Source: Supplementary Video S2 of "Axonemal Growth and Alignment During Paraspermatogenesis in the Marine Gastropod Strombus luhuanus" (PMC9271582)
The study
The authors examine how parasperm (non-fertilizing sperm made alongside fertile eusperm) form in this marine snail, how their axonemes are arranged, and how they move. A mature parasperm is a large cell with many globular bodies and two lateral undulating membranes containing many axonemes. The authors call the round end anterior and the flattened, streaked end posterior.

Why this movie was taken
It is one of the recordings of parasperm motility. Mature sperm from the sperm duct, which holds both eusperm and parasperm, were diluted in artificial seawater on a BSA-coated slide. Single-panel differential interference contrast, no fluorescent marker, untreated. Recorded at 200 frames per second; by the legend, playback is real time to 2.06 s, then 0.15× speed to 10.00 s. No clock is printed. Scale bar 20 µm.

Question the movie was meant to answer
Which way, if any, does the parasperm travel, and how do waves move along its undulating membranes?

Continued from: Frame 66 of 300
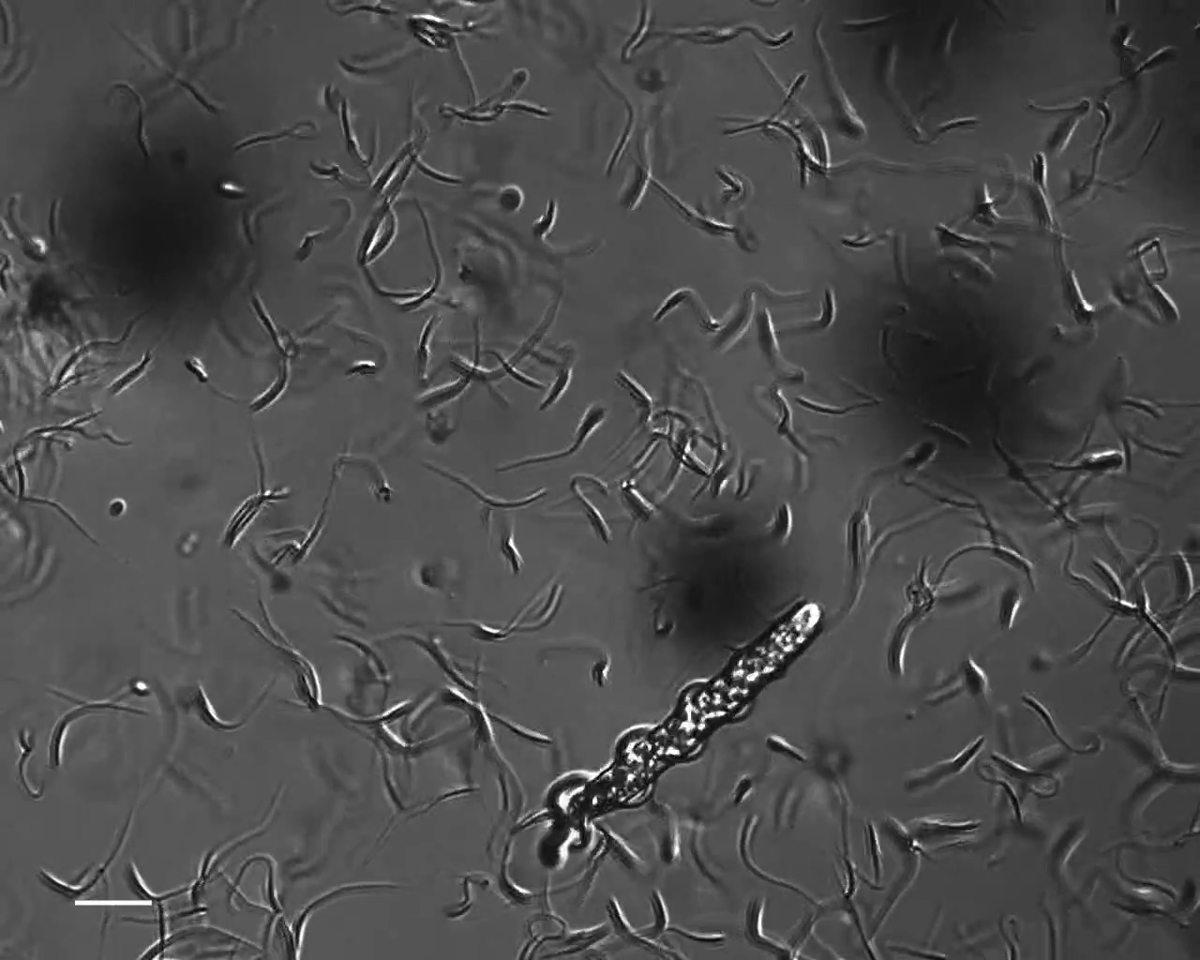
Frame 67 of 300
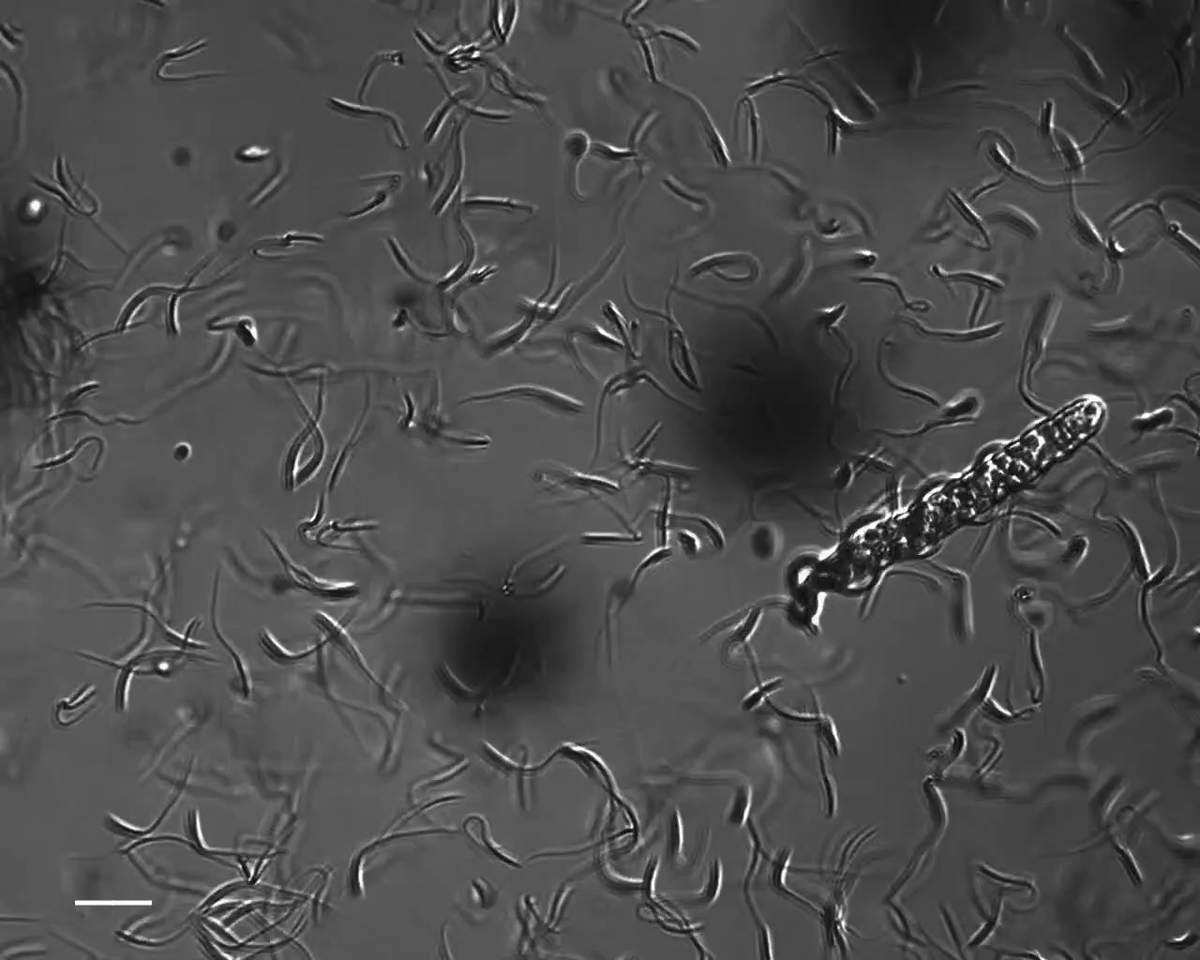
The parasperm has not reversed. The movie has cut back to the start of the same swim: the cell's pose and the surrounding eusperm match the first frame, so this is probably the slow-motion replay that the legend describes. Its blunt end lies about 92 µm back along its path, far too much for one displayed frame, yet its narrow posterior still points in the swimming direction.

The jump compares two moments about 2.2 s apart. The cell covered 92 µm, or about 42 µm/s. Two suspended round bodies lie about 22 µm back in nearly the same direction, supporting a current near 10 µm/s at their depth. If it also carries the cell, swimming contributes a little over 30 µm/s. The trunk's heading differs by about 6°, so the course was gently curved rather than strictly straight.

At 0.15× speed, successive frames should be about 5 ms apart, giving 10 to 20 samples per beat. That should settle wave direction, which this single posed shape cannot.

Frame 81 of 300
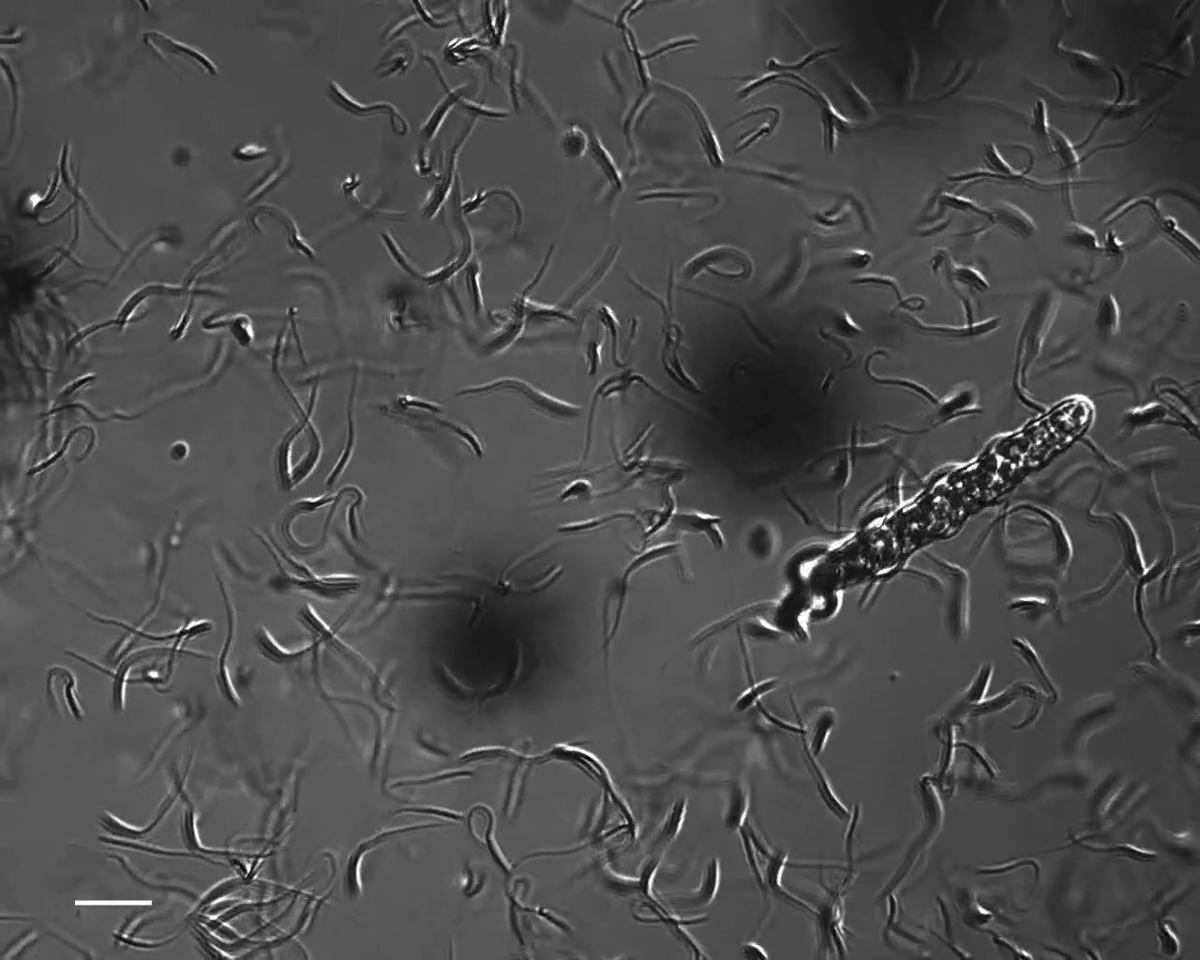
The undulating membranes send waves from the narrow posterior, which leads, back toward the blunt anterior, opposite to the cell's travel. During this slow replay, the bulges form beside the folded tip, on one flank and then the other, and step up the shoulder onto the trunk before new ones replace them. Samples 10–15 ms apart are now short compared with the beat, so a wave in the opposite direction no longer fits well.

Similar tip shapes return after about nine or ten displayed frames, or 45–50 ms, giving a beat near 20 Hz. This favours the faster, backward-wave alternative; the apparent tipward motion in real time was a sampling artefact. The axonemal bends therefore probably start posteriorly and push water toward the blunt end, driving the cell posterior-first.

The cell advances only about 3 µm in 70 ms, near 43 µm/s, which confirms the slowed timing. After allowing for the current, it gains roughly 1.5 µm per beat, a small fraction of the bulge spacing.

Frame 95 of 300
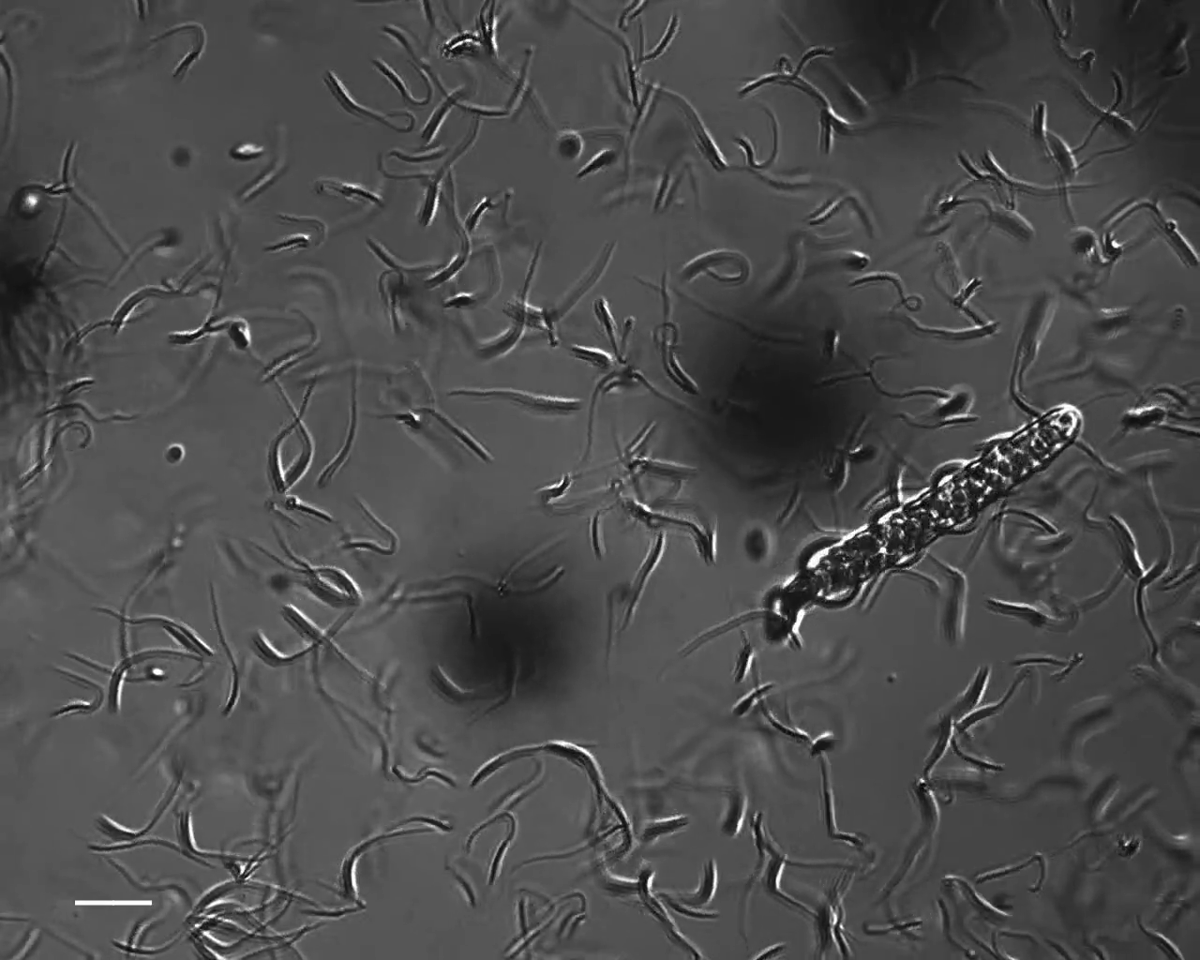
The parasperm continues to drive itself posterior-first with waves that run the other way, and one bulge can now be followed long enough to estimate wave speed. It forms beside the folded tip, climbs the neck and reaches the shoulder, covering about 13 µm in 35 ms. That is roughly 400 µm/s relative to the cell, which agrees with a spacing of 20–22 µm at about 20 Hz. The tip, neck and shoulder shapes each return after nine or ten displayed frames.

The cell advances only 3–4 µm in 70 ms. Allowing for the current, it swims at less than a tenth of wave speed, so most of the wave motion slips through the water.

Bulges on opposite flanks sit at nearly the same level, so the two membranes are close to in step during these beats. The bulges become lower once they reach the trunk but do not stop there; they keep running along both flanks toward the blunt end. Axonemes along the trunk are therefore probably still bending, perhaps more weakly or under more constraint from the globule-packed body.

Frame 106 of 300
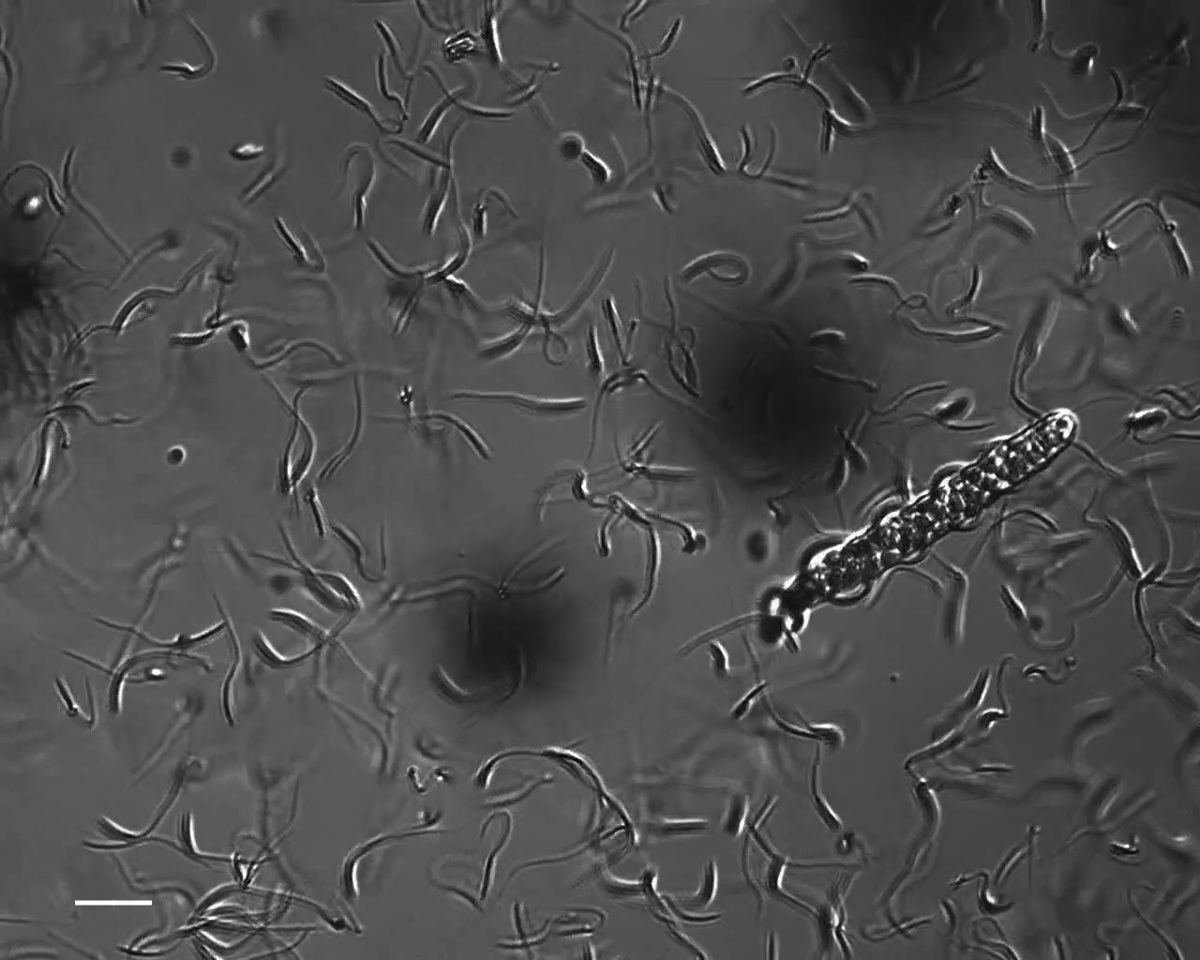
The parasperm completes another full beat of its undulating membranes, with the waves again running from the leading posterior toward the blunt anterior. Lobes swell on both flanks beside the folded tip, move onto the neck, then reach the shoulder as a new pair forms behind them. The starting shape nearly returns after about nine displayed frames, or 45 ms, which keeps the rhythm near 20 Hz. The cell itself advances only about 2 µm, as expected from its earlier pace.

Because each bend becomes visible beside the posterior tip, wave initiation probably lies there. In most flagella, bends start at the basal-body end, but where these many axonemes are anchored cannot be seen here. Paired lobes still lie at similar levels, but one flank has gained on the other by 10 ms or more since the replay began. This fits the opposite shifts of the two flanks in the real-time section, and it suggests that the membranes beat near one another's rate without being locked together.

A short eusperm just ahead of the tip swings through a wide angle without being carried along. Its own flagellum probably drives this, although flow from the beating tip could contribute.

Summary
The non-fertilizing parasperm swims by beating its undulating membranes, probably as dynein bends their many axonemes. In real time (frames 1–66, about 2.2 s), it advanced about 92 µm, near 42 µm/s, narrow end first. Its globule-packed trunk stayed almost straight and its heading turned only about 6°. It reached a eusperm tangle at about 1.8 s and entered without visibly slowing. At frame 67 the movie returned to the start, replaying the first 1.2 s of this swim with frames about 5 ms apart until frame 300.

The replay shows bulges forming beside the leading tip and running along both flanks toward the blunt end. They are roughly 20 µm apart and travel near 400 µm/s relative to the cell, more slowly toward the blunt end. One membrane beats at about 19 Hz and the other at about 21 Hz, so their bulges pass in and out of register. Backward waves and forward travel fit viscous propulsion, with most wave motion slipping through the water. Eusperm flexed independently, and none was visibly towed.

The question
The parasperm travels with its narrow end leading, while waves on both membranes run backward toward the blunt end. Frames 1–66 show travel clearly. Frames 67–300 show wave direction, because real-time sampling was too coarse to give it. The rounded end is labelled anterior in a companion recording, so this cell almost certainly swims posterior-first with posterior-to-anterior waves.

The answer is clear for this one cell, but partial for parasperm generally. In this species both directions occur; posterior-first swimming is faster, is most frequent shortly after dilution and is favoured by calcium entry, and cells later switch to anterior-first swimming [PMC13657279]. Speed through the water is uncertain. Small suspended bodies drifted the same general way at about 10 µm/s, suggesting a little over 30 µm/s, but large blurred bodies moved roughly oppositely at about 25 µm/s, so flow may differ with depth.

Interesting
1. The two membranes keep different beats. Their bulges are nearly level early in the replay, staggered around frame 140 and level again near frame 175; in real time, three-frame recurrences shift in opposite directions on the two flanks. Any mechanical or hydrodynamic coupling is too weak to lock them. Confidence is high for this cell. In the companion recording, the authors' arrows point opposite ways on the two flanks, which also fits separate control. Locally stopping one membrane would test for residual coupling.

2. Waves become visible beside the leading tip and weaken along the trunk without stopping. Bending probably starts posteriorly here, but direction can reverse in this species, so the starting site may not be fixed by axoneme anchorage. I am fairly sure of the visible pattern, but not its cause. Basal-body labelling would locate the anchors, and reactivating demembranated cells at different calcium levels would test whether calcium acts directly on the axonemes.

3. The parasperm crosses a eusperm tangle without visibly slowing or collecting cells. One proposal is that parasperm run ahead of eusperm in the female tract and later release their globular contents [PMC13657279]; this movie fits the fast swim but does not test the rest. Confidence is high for no visible towing here and low for function, since dilution and the coated slide may prevent adhesion. Tracking labelled eusperm in female-tract fluid, with and without parasperm, would test this.

